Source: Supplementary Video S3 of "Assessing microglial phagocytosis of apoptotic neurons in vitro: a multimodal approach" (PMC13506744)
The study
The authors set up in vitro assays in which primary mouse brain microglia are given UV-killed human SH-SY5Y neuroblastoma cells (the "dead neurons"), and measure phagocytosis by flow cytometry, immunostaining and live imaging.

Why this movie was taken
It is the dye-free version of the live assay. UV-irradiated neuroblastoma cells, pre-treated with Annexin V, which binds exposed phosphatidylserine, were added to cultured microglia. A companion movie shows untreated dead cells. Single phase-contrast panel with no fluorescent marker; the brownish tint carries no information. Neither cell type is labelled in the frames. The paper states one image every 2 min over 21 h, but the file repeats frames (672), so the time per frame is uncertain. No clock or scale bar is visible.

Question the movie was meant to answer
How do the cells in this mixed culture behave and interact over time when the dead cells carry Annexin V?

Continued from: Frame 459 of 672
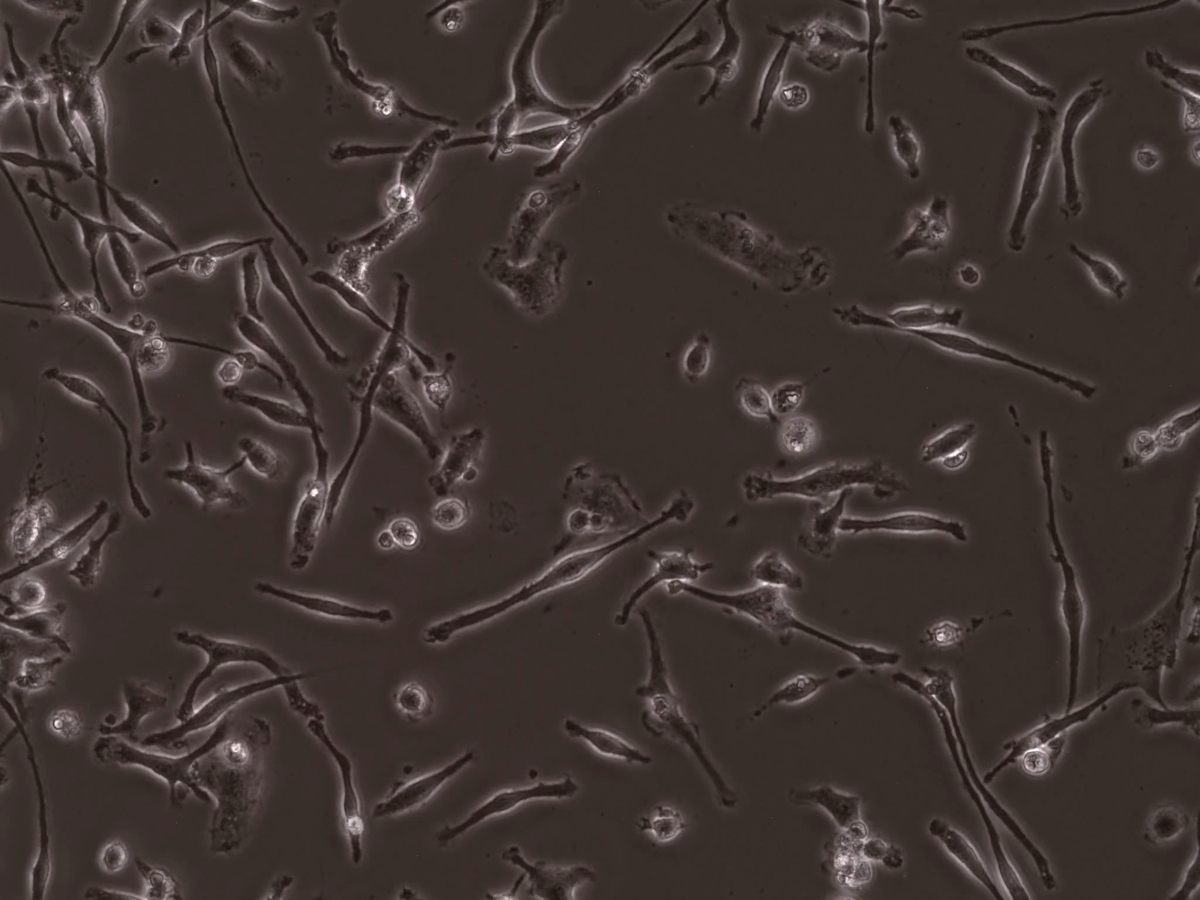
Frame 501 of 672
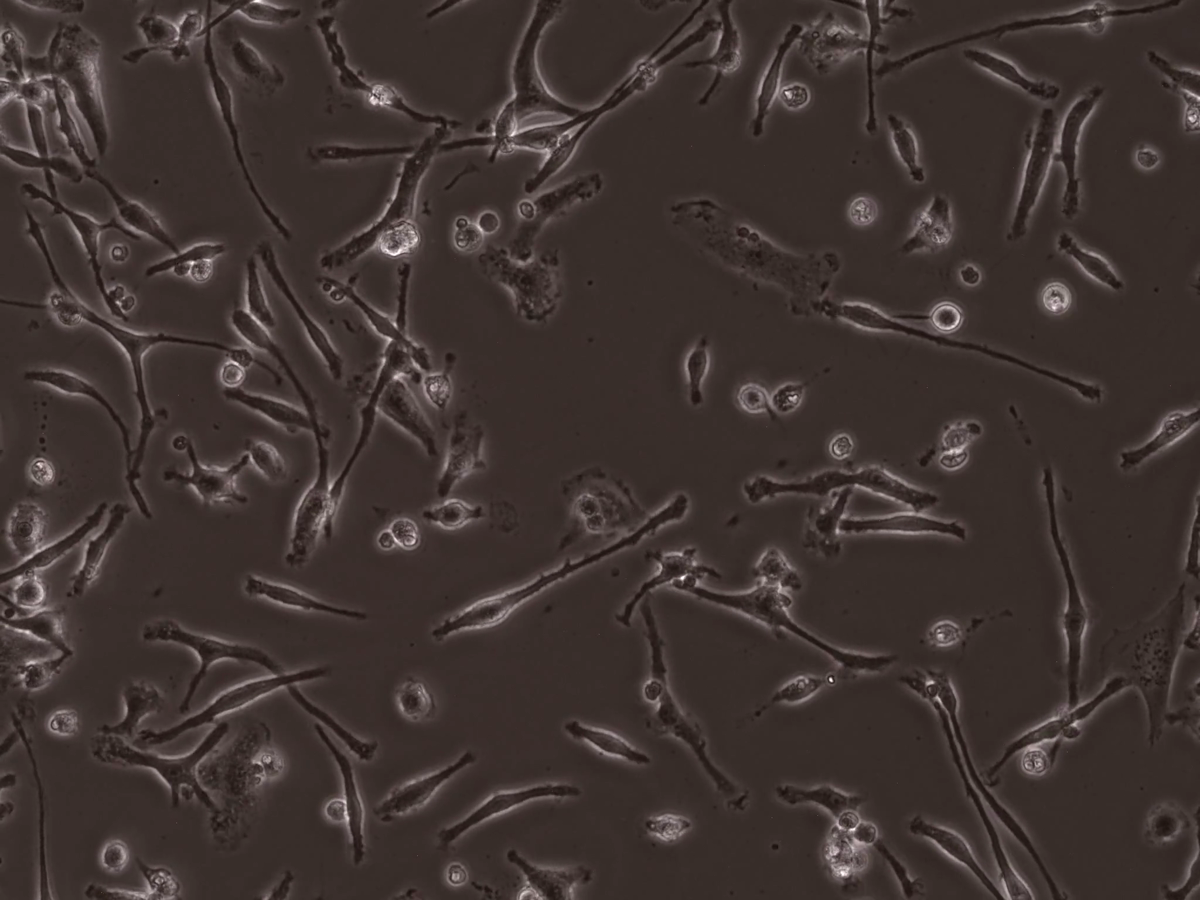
Some contracted cells are recovering while others round up, so rounding still marks a reversible adhesion state more often than death. The round cell beside the paired bodies near the crowd flattens into a spindle, and a bright ball at the right edge is replaced by an elongated cell, probably as integrin adhesions re-form. Conversely, the spindle resting on the long cell at the right gradually rounds into a refractile ball on a thin strand, and the oval cell carrying a small body suddenly collapses into an irregular, lobed mass.

The rough spindle near the upper crowd keeps shortening along a long granular neighbour until it is a lobed, granular ball on that neighbour's flank. The ball is therefore the contracted cell itself, now possible prey; whether the neighbour grips it or only lies beneath it is unclear. Death or reversible detachment would both fit.

The ball that touched the far-left branched cell has drifted off, so it was never engulfed. The slender lower-left cell's round body sits separately on its flank again, supporting surface attachment. The vacuolated cell draws in its sheet around two intact bodies, again without visible digestion.

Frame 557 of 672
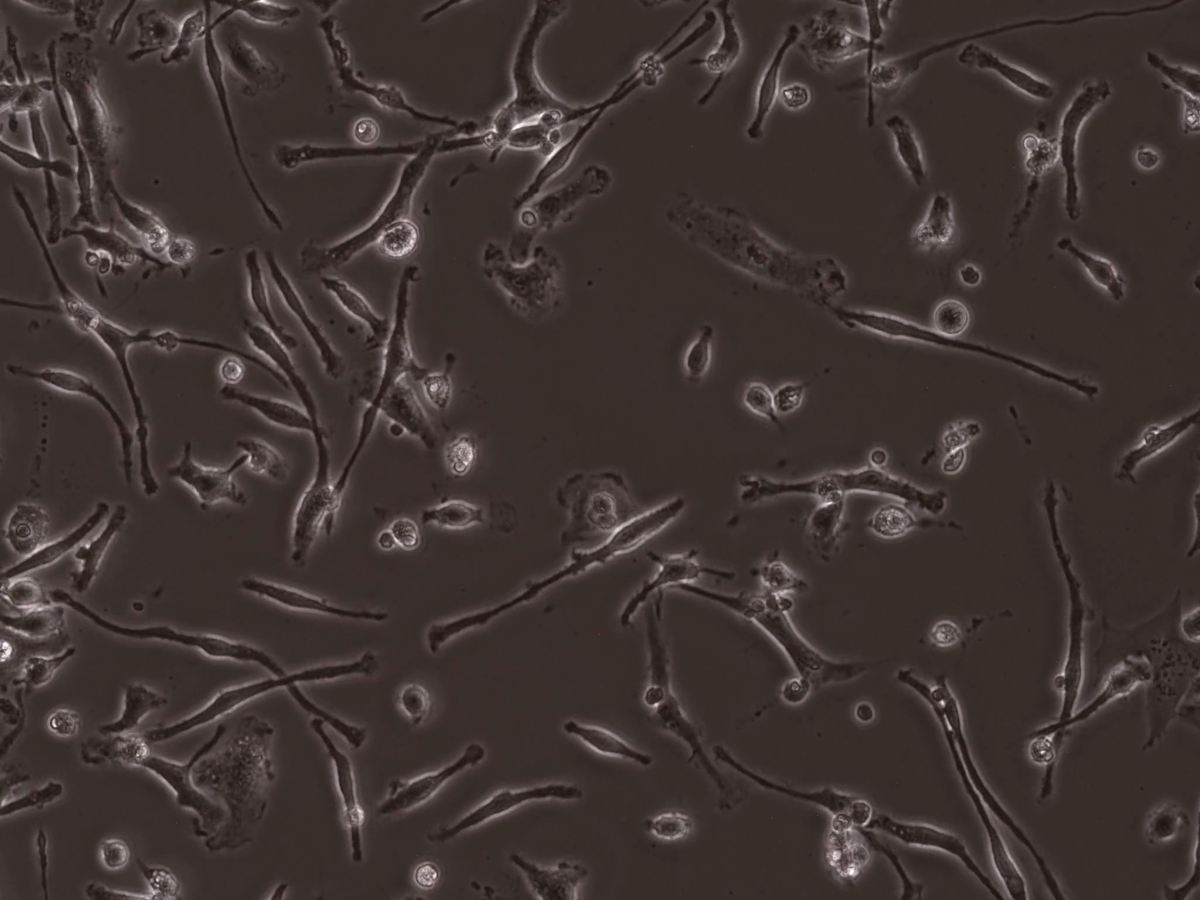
The microglia are mainly stretching and repolarising, while sporadic contraction continues. The lower-left branched cell loses its fork and drives one arm outward until it is a long bipolar cell, probably by actin protrusion at one end and retraction of losing branches.

At the far left, a branched cell's arm thins and lengthens while the granular lump it took from its neighbour's cluster reverses and moves steadily back toward the cell body, by about four of its own diameters. In zebrafish microglia, phagosomes formed at branch tips are carried to the cell body in this way (PMC9674339). Dynein-driven transport of ingested cargo would fit, but a surface-bound lump drawn back by membrane flow would look the same. The round corpse-like body beside that arm stays outside. Another body lingers at the foot of a long cell, then leaves.

A flat granular cell in the crowd rounds abruptly into a rough, refractile ball and does not recover; one of the upper-right pair contracts later, leaving a tail. Early death or reversible detachment both fit. Near the bottom, two elongated microglia now flank the refractile cluster, which remains intact: contact without visible engulfment. The vacuolated cell re-spreads around its two bodies, which now overlap near its centre.

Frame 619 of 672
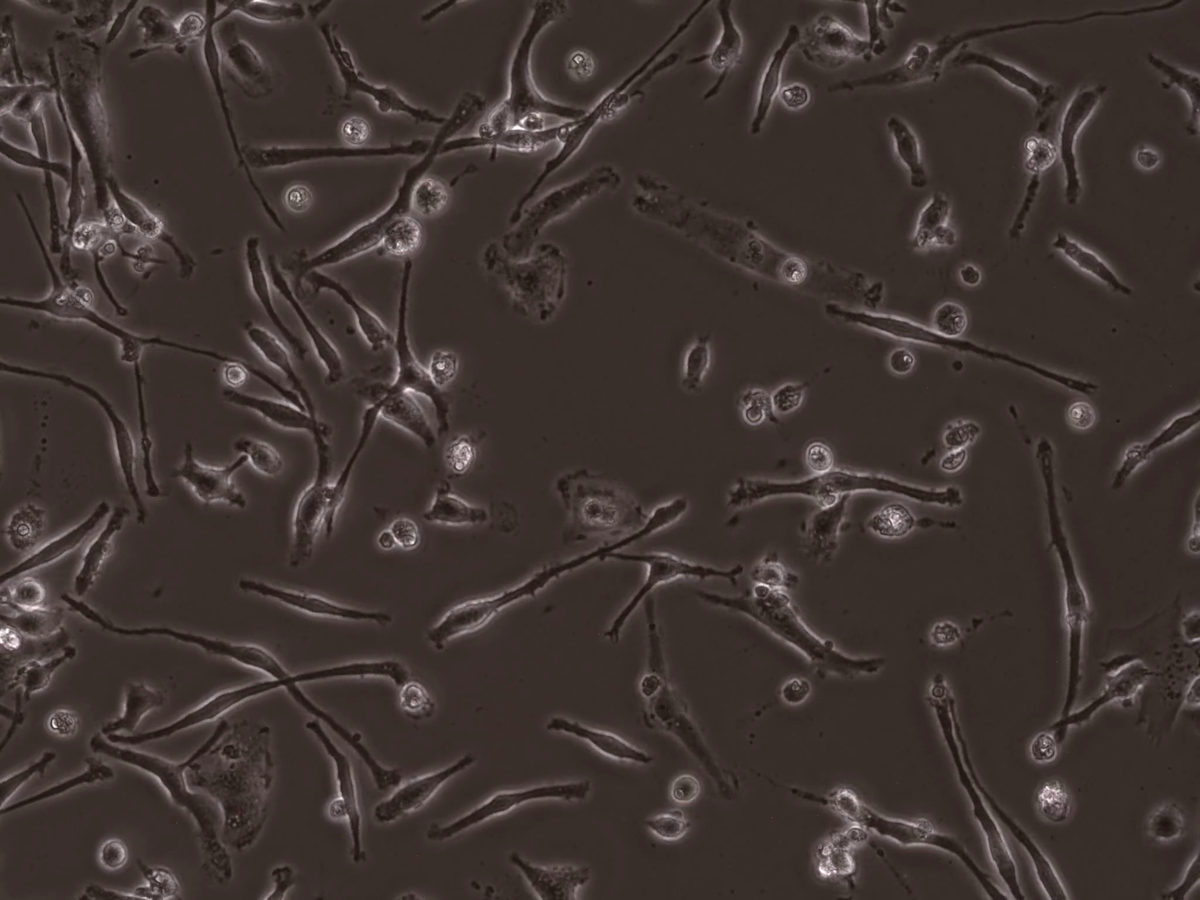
The microglia keep repolarising while more corpses arrive at their surfaces, and binding still outpaces visible uptake. The cell with a large granular ball on its flank still carries it, sharply outlined, so tethering fits better than engulfment; a second ball only touches it intermittently. The broad granular cell gains a small round body early in the interval and keeps it within its outline as it lengthens. This is an uptake candidate, but its bright halo suggests it still stands proud of the cell. Near a long lower-left cell, a round cell contracts and turns fringed, and the long cell then extends its tip to it and stays there.

In the central long cell, the bulging body shifts toward the opposite end, probably moved by actomyosin and microtubule motors during polarity reversal. The far-left lump reaches the branch point and stops there, still distinct. Delivery of cargo toward the cell body fits, although the lump could still be on the surface.

A spindle in the crowd grows a new arm as its small neighbour rounds up in the fork, perhaps becoming prey. Near the bottom, one of the cells flanking the cluster contracts into a bright ball, leaving the cluster uneaten.

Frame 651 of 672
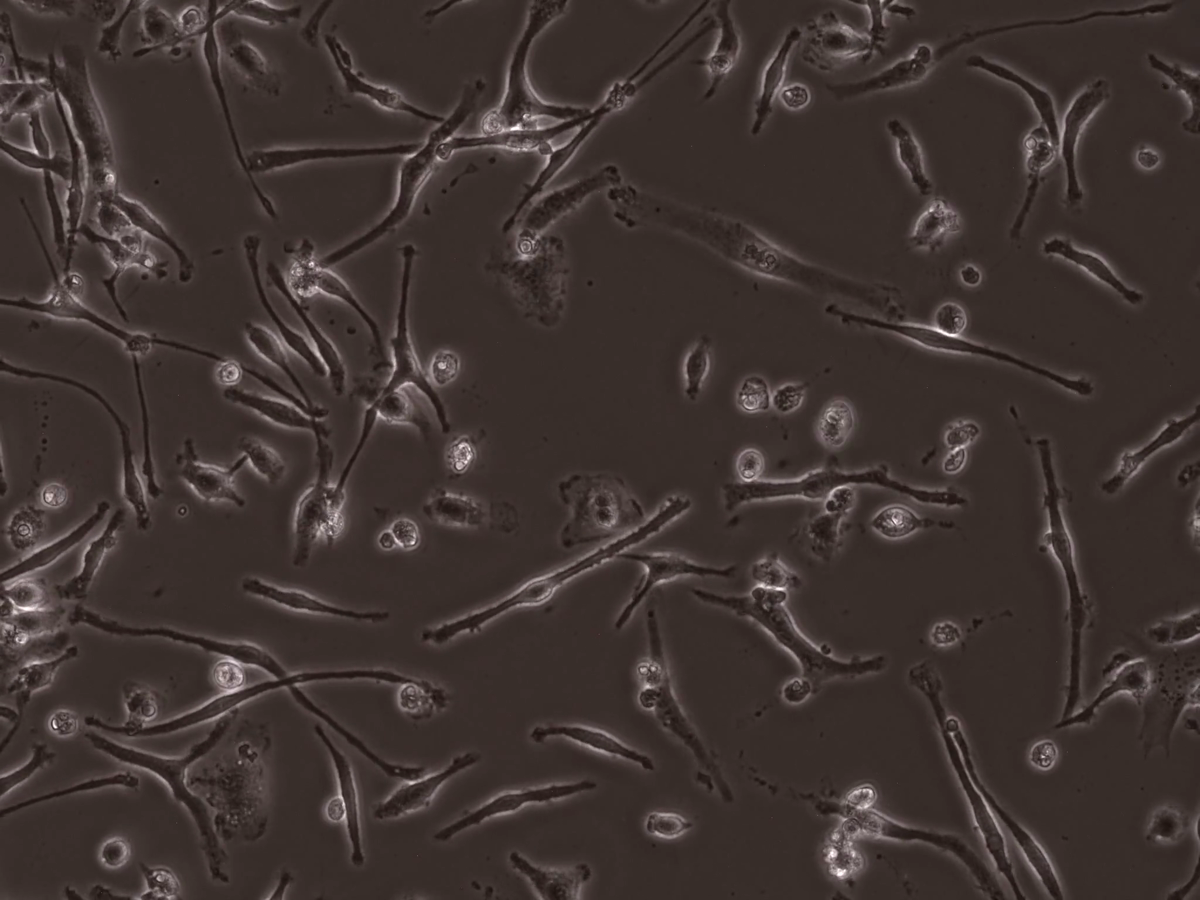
One body now appears to sink into a microglial cell, the clearest uptake sequence so far, and another breaks up against one. In the broad granular cell, the haloed body slides up to two older dark bodies near the cell's centre, loses most of its halo within a few images and becomes a dark-rimmed, somewhat smaller vesicle that moves with the cell. A halo fades when a round body no longer stands above the cell, so cup closure followed by phagosome shrinkage fits; flattening on the surface or a focal change cannot be excluded.

The large granular ball, itself a cell that contracted earlier, leaves its neighbour's flank, and what is probably the same ball next sits at that neighbour's lower tip, touching the head of a slender cell. It stays round briefly, then loses its halo and crumbles into small lobes. Piecemeal uptake of an ageing corpse would fit; so would fragmentation at the surface without ingestion.

Lower in the crowd, another granular ball lodges on a long cell's end and gradually blends into its outline, a further candidate, although overlap could hide it.

The central long cell's bulge returns toward the middle, so its polarity is still unsettled. The refractile cluster near the bottom remains uneaten.

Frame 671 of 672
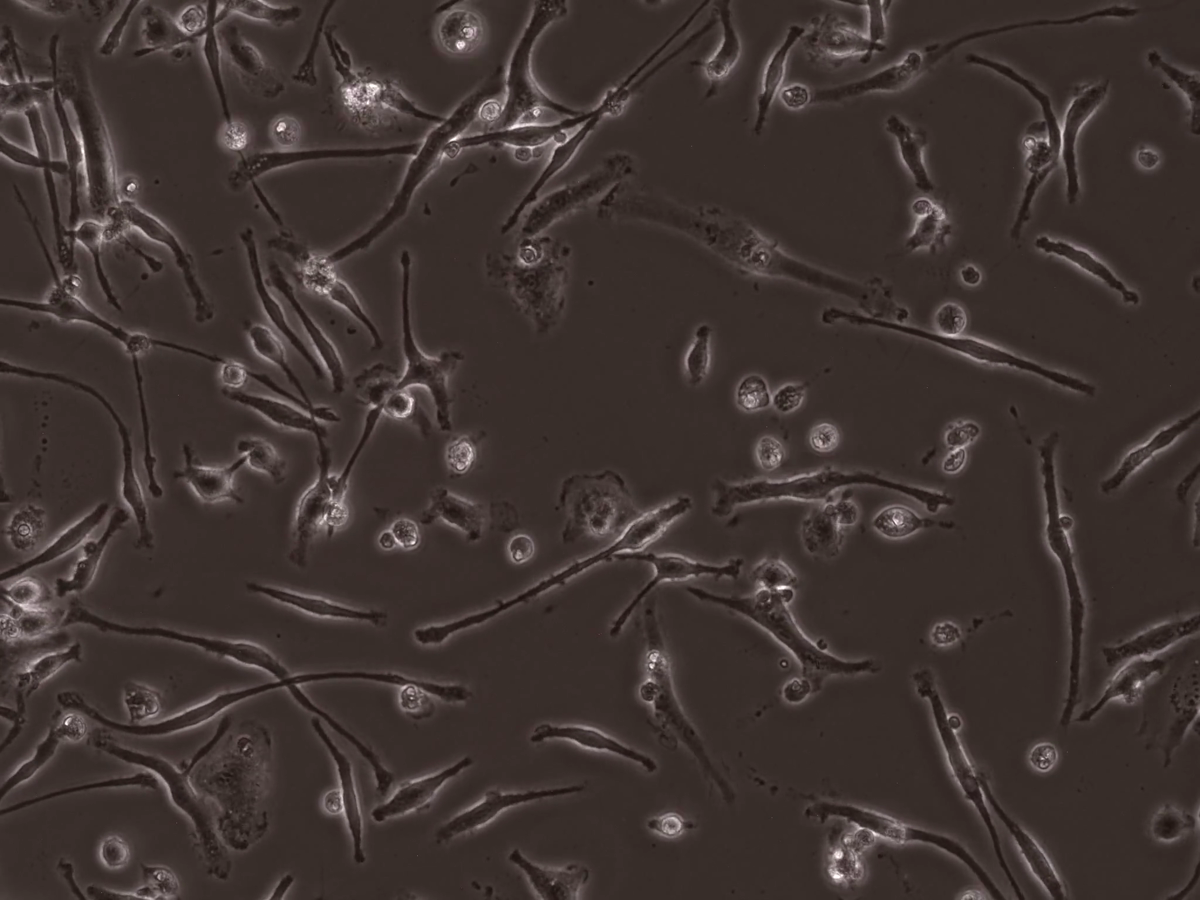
The microglia end the movie still repolarising, with most corpse contacts remaining exchangeable. The haloed body beside the crossed cells at lower left leaves early, and the round body beside the branched central-left cell leaves later, while that cell spreads a side lamella. The bright ball on the bottom cluster, probably the flanking cell that had contracted there, separates, slips along the neighbouring long pair and moves off uncaptured. Weak tethering dislodged by the medium would fit.

Three cases hold on. The broad granular cell keeps its new dark-rimmed body beside the two older ones, as retained phagosomes would be. The crumbled mass stays lobed over the slender cell's head, so its breakup has not led to visible clearance. Below centre, a bright body moves from a granular cell's flank over its outline, a candidate for uptake, while a darker body remains outside.

The central long cell's bulge moves to the upper end. In the final image, a spindle near the top abruptly carries a rough, bright mass, either blebbing or a delivered corpse.

Overall, binding is common, one likely engulfment is seen and none is proven; this movie alone cannot show whether Annexin V altered uptake.

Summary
Microglia catch dying cells by touching, holding and, if recognition succeeds, enclosing and digesting them; actin and adhesion drive each step. At frame 1 the culture is mostly rounded or short-processed cells among many refractile bodies. By frame 39 many cells have spread or elongated, and by frame 199 long spindles dominate and isolated compact round objects have fallen from about 40 to under 10. Part of that fall is round cells attaching, spreading or joining clusters; drift and uptake may also contribute. From then on, cells migrate, reverse polarity, contract and often re-spread. Corpse-like bodies mostly arrive passively, stick, and frequently leave. One cell blebs and detaches between frames 105 and 145. A far-left cell draws a granular lump from its neighbour's cluster (about frame 351), and the lump later travels back along the arm to the branch point (501–601). A spindle contracts into a ball on its neighbour (455–489); probably the same ball crumbles against a slender cell by 651, its fragments still there at 671. In the broad granular cell, a body that lands at 571 loses its halo around 629–637 and stays inside to the end. Frame 671 falls at about 21 h by the stated duration, or about 11 h if the 336 distinct images are 2 min apart.

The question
The movie answers partly. It shows how the cells behave: contact is common and binding ranges from fleeting (frames 1–21) to very long. The vacuolated cell keeps two bodies from the first frames to at least frame 643, a slender lower-left cell carries what is probably one body on its flank for most of the movie, and a branched cell bears the cluster near the bottom, which is still uneaten at 671. Some bodies are ignored: one near the far-left branched cell stays free on the same spot from frame 1 to frame 671, although an arm touches it. Uptake candidates appear around frames 5–21 and 571–671; the broad granular cell's late body is the strongest. Phase contrast cannot separate a body inside a cell from one on top, and several candidates failed. Neither cell type is labelled. The companion with untreated dead cells shows similar spreading and elongation, so these need no Annexin V, but it starts more crowded, so uptake cannot be compared fairly by eye. The treatment in this movie rests on its file number.

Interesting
1. The population elongates strikingly between frames 1 and 199. This could be recovery after plating, a microglial response to corpses, or growth of other or surviving cells. The change is certain; its cause is not, though the companion argues against Annexin V as the cause. Image microglia alone, with Annexin V alone and with corpses, using an Iba1 or CX3CR1 reporter and a neuroblastoma label.

2. Rounding and even lobing are often reversible: refractile round cells flatten (frames 21–57), a lobed cluster respreads into one flat cell (199–245), and an apparent corpse cluster becomes a branched cell (255–313). Shape is therefore a poor marker of death and would miscount prey. I am fairly sure of this. Test with propidium iodide, a caspase-3/7 reporter and prelabelled prey.

3. Held bodies have different fates. The vacuolated cell's pair persists almost throughout, while the broad granular cell's body loses its halo and looks smaller within a few tens of frames. Stalled cup closure or surface tethering could explain the first, and cup closure with phagosome shrinkage the second. I am confident of the retention and the halo loss, not of the mechanism. Test with pH-sensitive prey dye, LysoTracker and confocal stacks, with and without Annexin V.

